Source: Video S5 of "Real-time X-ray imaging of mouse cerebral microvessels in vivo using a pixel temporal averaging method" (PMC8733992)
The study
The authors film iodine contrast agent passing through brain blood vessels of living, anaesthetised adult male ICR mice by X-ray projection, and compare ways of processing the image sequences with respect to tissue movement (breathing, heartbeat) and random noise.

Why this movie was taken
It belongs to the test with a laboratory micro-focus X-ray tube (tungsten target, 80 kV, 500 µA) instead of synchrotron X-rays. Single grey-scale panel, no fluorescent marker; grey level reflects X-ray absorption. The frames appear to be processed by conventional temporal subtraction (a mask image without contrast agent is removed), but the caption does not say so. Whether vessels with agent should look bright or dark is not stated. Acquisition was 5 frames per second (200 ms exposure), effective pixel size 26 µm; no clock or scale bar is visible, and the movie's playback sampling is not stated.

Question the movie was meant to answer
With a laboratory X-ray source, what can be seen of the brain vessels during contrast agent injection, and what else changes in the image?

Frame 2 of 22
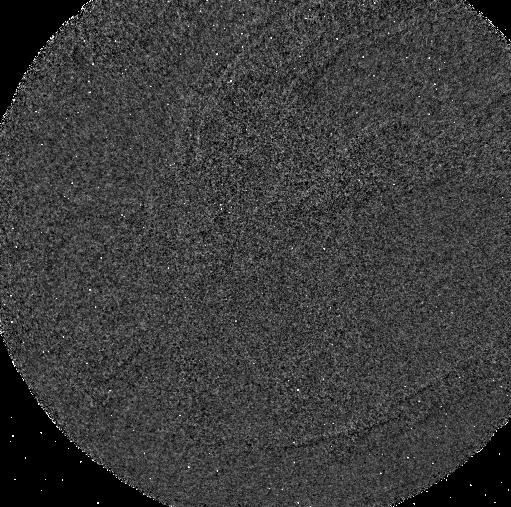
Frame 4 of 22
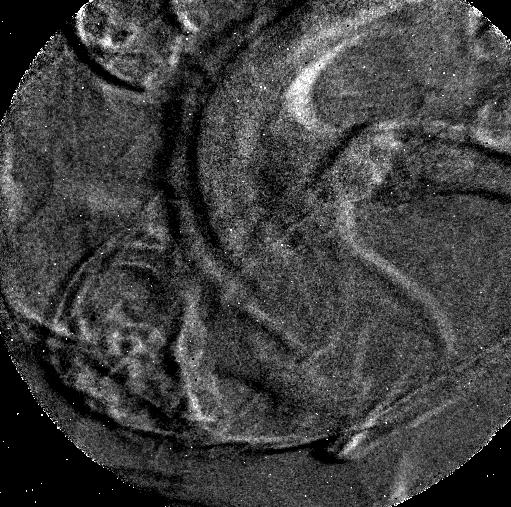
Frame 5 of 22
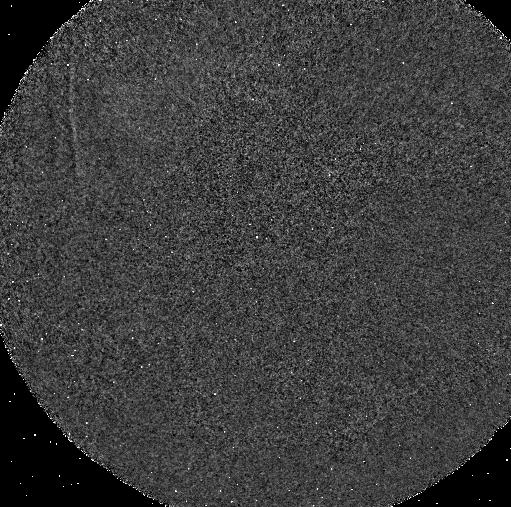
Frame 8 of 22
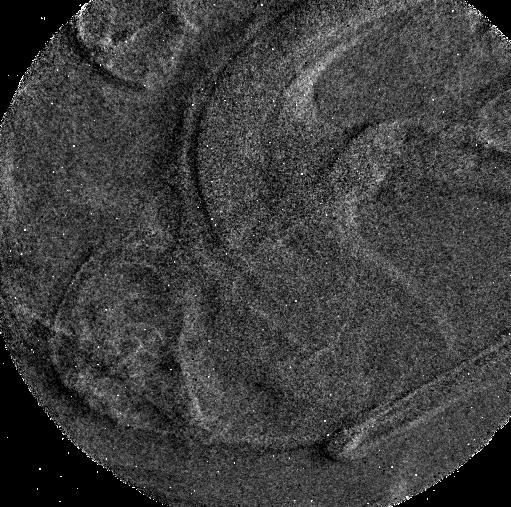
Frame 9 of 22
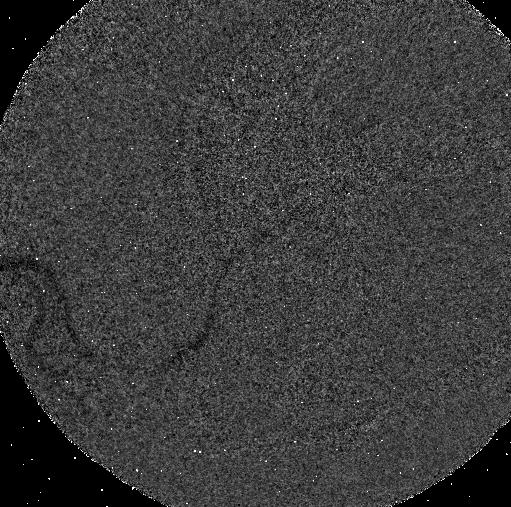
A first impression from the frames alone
The head may drift opposite to the breath during each pause, then reset: a ramp-and-reset cycle. Seen: the frames just after a displacement (5, 9, 15, 18) match the mask almost perfectly, while faint edges build in the pauses that follow (2-3, 6-7, 10-13, and weakly 21). In frames 11-12 the faint edges look inverted relative to breath frames: the strip along the crescent is dark where breath frames show it bright, and the curved skull border is bright where frame 4 shows its inner dark line. The notes treated these as a slight residual offset. Inference: inspiration may jerk the head one way, and slow passive relaxation of chest and neck may then carry it past the mask position the other way. The mask would then have been taken early in expiration, so late-expiration frames are not true rest.

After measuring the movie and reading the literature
Mouse head keeps creeping between some breaths
In two of three measurable gaps between presumed breaths the anaesthetised mouse's head kept creeping slightly after the breath, and the faint 'reversed' edges mean only that it passed the position it had in the reference picture.

What cannot be tested comes first. There is no respiration trace or ECG, and displacement in micrometres could not be measured because vessel tracking failed on the breath frames themselves. 'Breath' is therefore an inference, and so is any mechanism.

The first frame is blank, so it is the mask or equals it. 'Opposite' means only the far side of the position in frame 1.

Against the breath pattern, 6 of the 8 claimed frames (2, 6, 10-13) are reversed, by about 3-5% of the frame-4 displacement, and 2 are not: frame 3 has the breath's sign and frame 7 is near zero. Frames 11-12, the reader's best example, hold.

For trend, templates built in one set of pauses were applied to the others. A fall after the displacement appears in 2 of 3 pauses: 5-7, as a single step, and 9-13, sustained. Pause 2-3 shows none. Four of 5 first-after-breath frames are high; frame 21 is not. Shuffling order gives p = 13/720. The trend in 9-13 survives a template from pre-contrast frames only, removal of a contrast map, and separate upper and lower head regions, so filling vessels do not produce it.

I had said the creep levels off by frames 11-12. A held-out template contradicts that: it slows but continues, frame 13 minus 11 being -0.110 (SE 0.027), before returning at 15. The reader's ramp is thus not excluded; one five-frame pause cannot separate it from slowing settling. Nor can it exclude an injection effect, since this pause coincides with agent arrival, or an aliased heartbeat. The rest pattern resembles the breath pattern only weakly and turns back along the breath axis, so it is not simply the breath reversed.

The slow creep repeats in 0 of 2 other independent movies. S3 passes to the far side of its mask in both cycles, but by an abrupt two-frame step; S1 has a small opposite offset and no ramp. These support dependence on mask phase only.

The source paper blames mask mismatch and plots periodic tissue motion from synchrotron data; its one tube figure, Fig 8, shows bone-edge artefacts but no signed motion. Artefacts from phase-mismatched masks are known (PMC12339635), as is decaying expiratory return in mice (PMC9345384). What remains is a small creep in one mouse: ordinary, and mainly a warning about choosing masks.

Last, frame 22 is out of perfusion order. The order of frames 2-8 is unverified; that of 9-13 follows vessel filling.

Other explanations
1. Continuing ramp, or overshoot beyond true equilibrium, as the reader proposed (about 12%). For: no plateau by frame 13 (13 minus 11 = -0.110, SE 0.027). Against: the steps shrink (-0.22, -0.18, -0.05, -0.06); equilibrium is unknown, so overshoot cannot be read from the mask. Slowing creep and ramp are not separated by one five-frame pause.

2. Heartbeat aliased by 5 fps (about 10%). For: could give a slow sweep with a non-breath direction. Against: 4 of 5 first-after-breath frames are high; 200 ms exposure averages much of a beat. Cannot be tested without ECG.

3. Injection-related movement in 9-13 (about 10%). For: the only sustained trend coincides with agent arrival. Against: resets at 15 and 18; pre-contrast frames 5-6 fall in the same pattern.

4. Noise, mask noise or contrast leakage (about 3%). Against: held-out templates, shifted nulls, pre-contrast template and contrast regression.

A further pre-breath pattern (bars at left in 3, 7, 13) correlates only 0.03-0.07 between steps (null SD about 0.01); unresolved.

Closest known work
Nearest: PMC12339635 (opened, passages). Respiratory phase mismatch between mask and contrast images causes subtraction artefacts; phase-matched masks reduce them. Same: why signs depend on the mask. Differs: human abdomen.

PMC9345384 (opened, passages): fitted decay of the expiration phase in free-breathing anaesthetised mice by X-ray, with heartbeat superposed. Differs: lung attenuation, not head position.

PMC7467167 (opened, passages): earlier paper with a matching tube setup (5 fps, 200 ms, 26 µm); background movement from breath and convulsion separated by frequency. Differs: no signed within-pause motion in the passages read.

PMC13342594 (opened, passages): X-ray tomography of tissue motion in living mouse heads; no such creep in the passages read.

PMC11833147 (opened, passages): breathing and heart rate from brain tissue motion by ultrasound; rates, not creep.

Left as new: only the small within-pause creep of the head in this one movie.

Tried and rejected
- My earlier statement that the creep levels off by frame 11-12: based on a template containing other late frames; held-out templates show continued slow change. Withdrawn.
- Vessel registration: optimiser stuck; grid version failed even on breath frames, and scaled breath subtraction gave scattered matches.
- Gradients from Fig 8a: file not in the sandbox.
- S6 as a test: roughly 11-frame running means.
- S1 rest-only decomposition: dominated by frame 16 and by frames 3, 19, 20; no ramp.
- First breath projection with a rest-mean reference, replaced by a check.

